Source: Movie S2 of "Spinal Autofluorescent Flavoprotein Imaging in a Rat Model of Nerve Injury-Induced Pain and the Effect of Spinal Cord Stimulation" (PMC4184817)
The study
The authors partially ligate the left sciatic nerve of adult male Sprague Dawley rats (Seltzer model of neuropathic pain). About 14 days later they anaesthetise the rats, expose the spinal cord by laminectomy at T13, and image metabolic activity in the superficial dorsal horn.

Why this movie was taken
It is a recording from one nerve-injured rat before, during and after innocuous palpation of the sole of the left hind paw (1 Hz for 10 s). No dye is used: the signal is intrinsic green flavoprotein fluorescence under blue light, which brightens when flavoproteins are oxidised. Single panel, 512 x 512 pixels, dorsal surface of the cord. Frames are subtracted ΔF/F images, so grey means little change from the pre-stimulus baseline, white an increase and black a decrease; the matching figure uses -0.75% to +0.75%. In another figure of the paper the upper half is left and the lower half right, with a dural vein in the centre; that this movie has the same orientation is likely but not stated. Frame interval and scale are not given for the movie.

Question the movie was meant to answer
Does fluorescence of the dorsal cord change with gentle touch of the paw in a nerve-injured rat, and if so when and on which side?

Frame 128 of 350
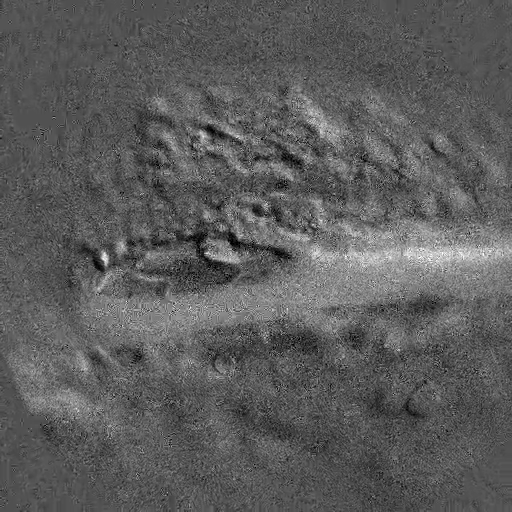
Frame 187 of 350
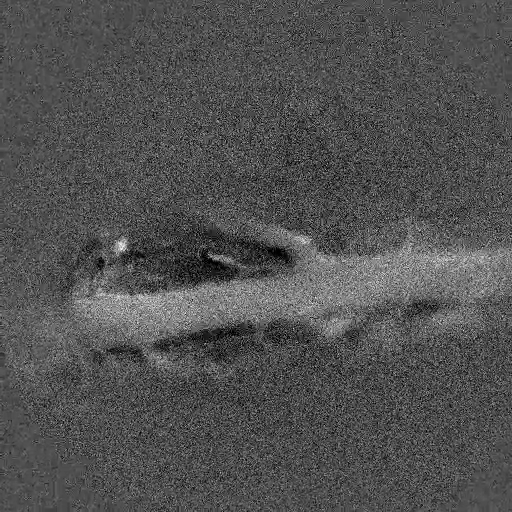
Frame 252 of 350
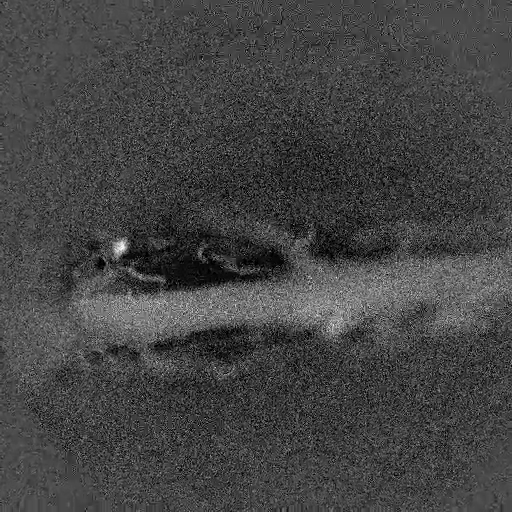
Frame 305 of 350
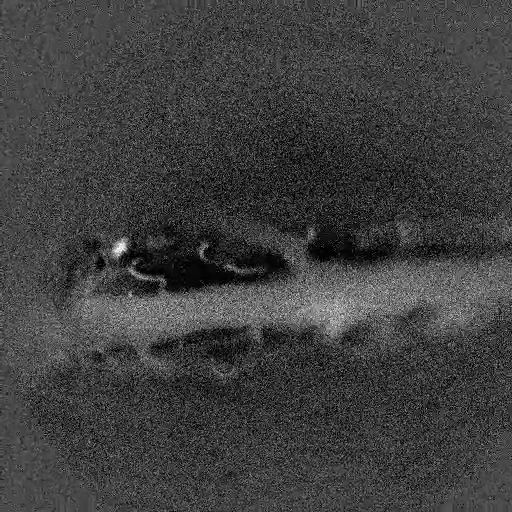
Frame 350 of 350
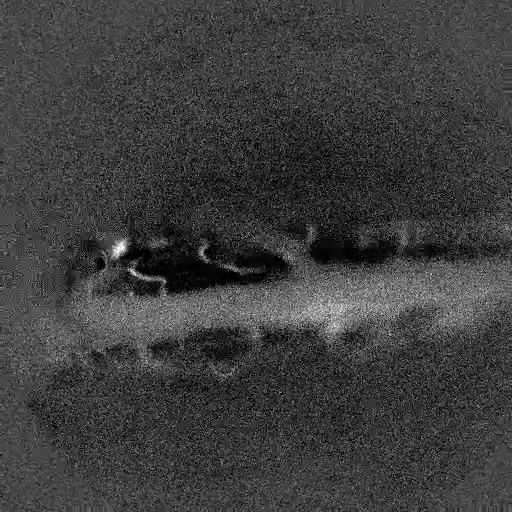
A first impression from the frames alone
A diffuse left-dominant loss of fluorescence begins as the probable touches end, and it persists. Seen: no clear left patch at frames 80-90 or 160. A faint dark patch is present lateral to the fork by 187-200, is broad by 250, and remains to 350. The notes put it at about twice the loss on the matching right side, with both sides equal farther from the midline. It keeps its place through all phases of the fast movement and has no paired edges, so simple displacement explains it poorly. Known: in cortex, activity-driven flavoprotein brightening can be followed by a slow dark phase, and blood absorbs green emission. Inference: the injured dorsal horn may give mainly a negative signal to touch (more parenchymal blood or reduced flavoproteins), with any positive phase hidden by movement. Uneven bleaching, slow tilt and a changing fluid film remain possible.

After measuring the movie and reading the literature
Left-sided dimming after touch partly reflects baseline brightness
After the paw touches end, the spinal cord dims on both sides together in this one rat, and about two thirds of the extra darkness on the injured left side can be put down to that side being brighter to begin with; the rest is unexplained.

What could not be tested comes first. There are no raw frames, no untouched or right-paw trial, no blood measurement and no flavoprotein block, so the cause of the dimming, and even its link to touch beyond timing, is untested. All counts come from one recording of one rat, plus one nerve-shock recording.

The dark patch is real. Ten bursts of tissue movement mark ten touches, frames ~66-153. Afterwards the left cord falls from about +12 gray levels to -33 and the right to -22. The left loses more in 15 of 15 paired bands, by 1.11 to 2.31 times. It is present at every phase of the fast vascular rhythm. Beside the fork the sides do not become equal farther out, contrary to the notes.

The proposed meaning, a mainly negative response of the injured dorsal horn, is not supported. The frames behave like plain subtractions: noise is highest over bright tissue, and the scale is a fraction of the 16-bit range. Equal percentage losses then look darker where tissue is brighter, and the left is brighter. Brightness estimated from noise accounts for about two thirds of the left-right gap in the patch: -24 to -25 predicted, -29.9 seen, -16.4 on the right. After touch both sides follow one time course, left being a near-fixed multiple of right in 3 of 3 column ranges (r about 0.99). A left multiple above 1 is already present before touch in 15 of 15 bands, with intervals overlapping the later ones in 11 of 15.

Several measurements go the other way. In 4 of 15 bands the multiple is clearly larger after touch, and the pre-touch match disappears in many bands without corner correction. Loss exceeds the brightness ratio in 13 of 15 bands and the gain of shared slow fluctuations in 14 of 15. At matched brightness the left loses more in 6 of 7 bins here, though four differ by under 4%, and in 6 of 6 bins of the nerve-shock movie. Compression may distort the brightness estimate, so I leave the residual unresolved.

The paper calls a later dark phase typical of nerve shocks and excludes it from analysis; the patch is visible in Fig. 4B. All five figures were opened. Blood absorption causes such decreases in mouse cortex, while mouse cord reportedly has no marked hemodynamic response.

Verdict: chiefly a display effect on a known dark phase, with a possible modest left-weighted remainder (about 20%).

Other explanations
1. A left-weighted dark response to stimulation (more blood or reduced flavoprotein) added to the brightness effect. For: points a, c, d, e above. Against: after touch no separate left time course. About 20%.
2. Cause of the shared dimming (all untested): bilateral flavoprotein dark phase, which the paper calls typical for nerve shocks, about 45%; blood-volume or systemic change, about 35% - haemoglobin lowers green fluorescence in mouse cortex and shared rebounds peak near frames 225 and 262, but mouse cord reportedly lacks marked hemodynamic responses; slow focus, tilt, fluid or other, about 20%.
3. Steady bleaching alone: poor fit; both sides rise first, fall after about frame 155 and rebound. Under 10%.
4. Fast movement: does not explain the dark phase (no rhythm-phase dependence).
5. Positive phase wholly hidden, as the reader inferred: not supported; a left excess of +10 to +17 shows during touch in 2 of 3 column ranges, but it pulses with tissue texture and may be displacement.

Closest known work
Nearest: PMC4184817 (source, opened). Same: the dark phase, including the patch visible in Fig. 4B. Left as new: only the left weighting of that phase after touch, most of which I attribute to brightness.
PMC4499883 (passages): mouse cord, hindpaw vibration; ipsilateral but positive, about 1%, peak 0.6-0.8 s, hemodynamic responses 'not marked'; no lasting dark phase in passages read.
PMC6851834 (passages): same mouse method, early window only.
PMC5759369 (passages): mouse cortex; signal decrease absent after haemoglobin correction.
PMC3882276 (keyword search only, no match).
PMC6440970 (passages): monkey cord fMRI, ipsilateral response to touch; different signal.
The group's earlier spinal paper (ref. 3) was not found in the open collection, so prior report there is not excluded.

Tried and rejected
- Uncorrected traces as the main measure: corners drift over 20 gray levels. They were kept as a check, and weaken the pre-touch argument.
- My earlier statement that left excess is absent in S1: withdrawn; matched for brightness it is present.
- My earlier claim that the same multiple holds before and after touch: narrowed to 11 of 15 bands.
- Noise variance from frames 300-350 as proxy: gives ratio 0.96 and predicts only -14.1; set aside because dark clipped pixels lose noise. The three earlier windows agree (1.46-1.52).
- Bands under 90 px from the midline: vein edges and defocus dominate.
- Limits: no raw frames, uncertain display scale, one rat, lossy video.

